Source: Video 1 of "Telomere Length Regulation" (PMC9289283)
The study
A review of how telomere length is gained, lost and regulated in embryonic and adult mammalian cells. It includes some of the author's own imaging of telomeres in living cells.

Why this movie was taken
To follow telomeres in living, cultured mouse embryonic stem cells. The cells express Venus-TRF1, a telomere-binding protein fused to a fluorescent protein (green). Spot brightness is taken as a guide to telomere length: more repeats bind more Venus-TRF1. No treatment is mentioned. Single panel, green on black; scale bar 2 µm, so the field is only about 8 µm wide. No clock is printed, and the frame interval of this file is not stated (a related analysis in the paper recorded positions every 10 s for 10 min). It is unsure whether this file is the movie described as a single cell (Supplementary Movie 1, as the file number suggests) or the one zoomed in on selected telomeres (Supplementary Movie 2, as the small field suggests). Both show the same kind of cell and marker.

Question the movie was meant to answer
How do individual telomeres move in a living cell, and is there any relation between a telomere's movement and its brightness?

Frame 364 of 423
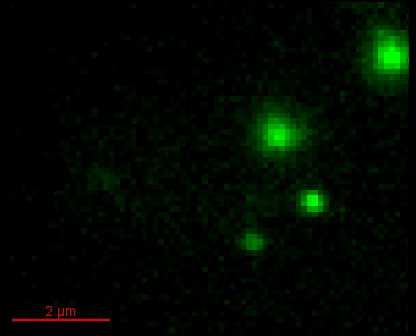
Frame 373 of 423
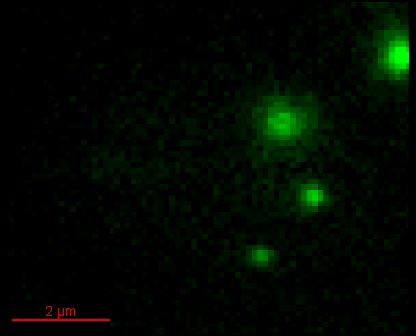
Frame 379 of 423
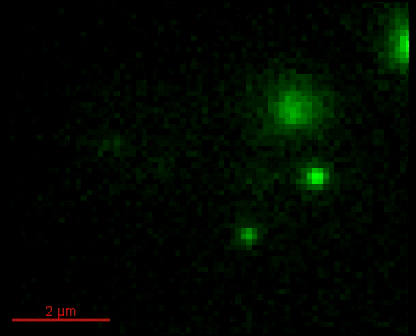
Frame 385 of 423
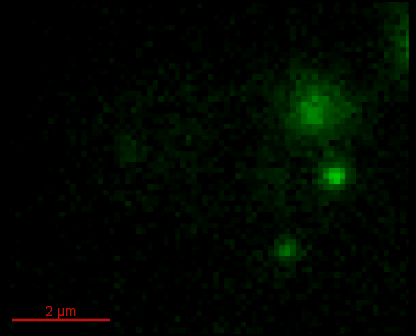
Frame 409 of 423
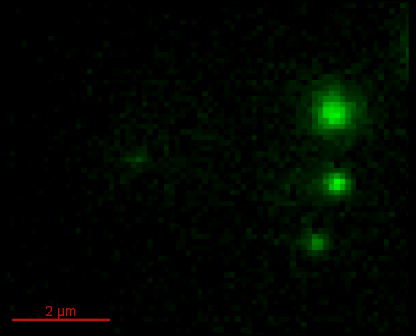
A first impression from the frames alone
Late on, the bright patch lags behind while three other telomeres travel together. Seen in frames: over the last interval the third telomere and the faint far haze each shift roughly 1.4 µm toward the nearby field edge, and the isolated telomere shifts about 1.75 µm. The patch shifts only about 0.7 µm the same way. The third telomere's bearing from the patch swings one way and the isolated telomere's swings the opposite way until the three stand almost in a line. Rigid in-plane rotation cannot turn both neighbours in opposite senses. Inference: the patch is the outlier relative to a displacement shared across about 4 µm. It could be anchored (for example to the lamina or a dense chromatin body), or the nucleus could be compressing along that axis. The notes used the patch as their reference, so part of the isolated telomere's late motion may really be patch motion. This bears on both the 'bright means less mobile' reading and the proposed coupling of patch and third telomere.

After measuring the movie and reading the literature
Bright telomere moves least, but not alone
Late in this one cell four telomere spots drift the same way and the bright one moves least, but the faint distant spot moves nearly as little, so ordinary uneven telomere motion on a shared drift is enough to explain it.

The tests that would settle this, full 3D registration and a lamina or chromatin marker, cannot be run on this file. This is one event in one cell with four sites.

The first reader saw the bright middle telomere (the patch) fall behind while an upper telomere, a small lower telomere and a faint distant haze travelled together, and suggested anchoring or nuclear compression.

Part of this is seen. The file repeats each image three times, so the interval is 20 real images. The patch has the smallest rightward shift in 32 of 35 pairings of start and end images taken while it is sharp. Its two near neighbours do swing in opposite senses around it. Among the three near sites the patch is the odd one out, 0.56 um against an earlier maximum of 0.43, and the patch-upper change, 0.65 um, exceeds its earlier maximum of 0.38. A modest lag is therefore real.

The grouping of three against one is not supported. The averaged shifts are patch 0.62, haze 0.79, upper 1.11 and lower 1.25 um. The haze moves most like the patch in 24 of 35 pairings, although with the last blurred images as the end this falls to 10 of 21. When each site is left out of a rigid fit, the lower telomere is the largest outlier in 24 of 35 pairings and the patch in 6. The last-frame patch position is also unreliable, as the spot has blurred into two weak lobes.

The simplest account is a shared drift plus independent telomere motion. All four sites jump right between frames 379 and 391 and all move down-right at 409-421, when the patch no longer lags. The lower telomere was restless long before: its position relative to the patch changed by up to 1.30 um earlier, against 0.90 um late. In the whole-cell movie, 13 of 16 bright complete tracks show a residual above the patch's 0.41 um at some time over 15 images, though that movie's interval may differ and linking errors are likely. A tilt may add to the patch-upper change, since these spots exchange focus near the end.

The source paper's Figure 3 and supplement give cumulative distances and mention no drift correction. Independent, heterogeneous telomere motion is known from human cancer cells, as is the need to remove nuclear movement first. What remains is a description of one episode. Anchoring is untested, not excluded, and not needed.

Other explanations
1. Tilt or depth change contributing to the patch-upper change: upper sharpens as patch blurs at 403-421; but most of the shift precedes it, and patch and isolated are both in focus yet shift about 0.6 um differently. Contributor ~40%, whole cause ~12%.
2. Patch transiently restrained or anchored. For: smallest x-shift in 32 of 35 pairings and above its earlier range. Against: haze moves similarly; patch still moves 0.5-0.9 um; its step size (median 0.13 um) equals that of upper (0.12); lag not growing at 409-421. ~10%; no marker.
3. Compression or strain of the nucleus. Leave-one-out affine residuals are 0.5-2.5 um; the patch's is in fact the lowest of the four (0.70) but four points against six parameters give no test. Upper and isolated lie either side of the patch in y yet both shift more. ~8%.
4. Defocus bias: real at 415-421, makes the last-frame number unreliable, does not cause the difference already present at 391-409.

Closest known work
Nearest: PMC2585561 (opened). GFP-TRF1 telomeres in human cancer cells move independently and heterogeneously within one nucleus, shorter ones more, and no less near the periphery; drift and rotation were checked. Same: neighbours differ in motion and the dim one is most mobile. Differs: human cells, full stacks each second, no shared late shift. Left as new: only the description of one episode in one mouse ES cell. PMC535927 (opened): nuclear particle tracks need correction for translation, rotation and deformation; same confound, other particles. The Lisaingo 2014 Venus-TRF1 paper was searched for, not found, so not read. Searches 16-19, 22-24 and 28 returned no anchored laggard telomere of this kind among titles and openings.

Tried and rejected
First tracker lost the isolated telomere at frame 385; re-tracked with a wider gate. Affine fits rejected: no power. Frame 364 alone is a poor start (patch jitters ~0.1-0.2 um), so windows and all pairings were used. Display saturation: 0-34 clipped px near the patch, judged too few to move a compact centroid by 0.5 um (inference). Edge spot not used: clipped by the border. Haze width fits are erratic. Steps in haze position noise give 0.84 probability that its x-shift is nearer the patch's than upper's, so the two-and-two grouping is favoured, not proven; it weakens when 415-421 is the end. Baseline covers only frames 226-355; earlier frames were not tracked.

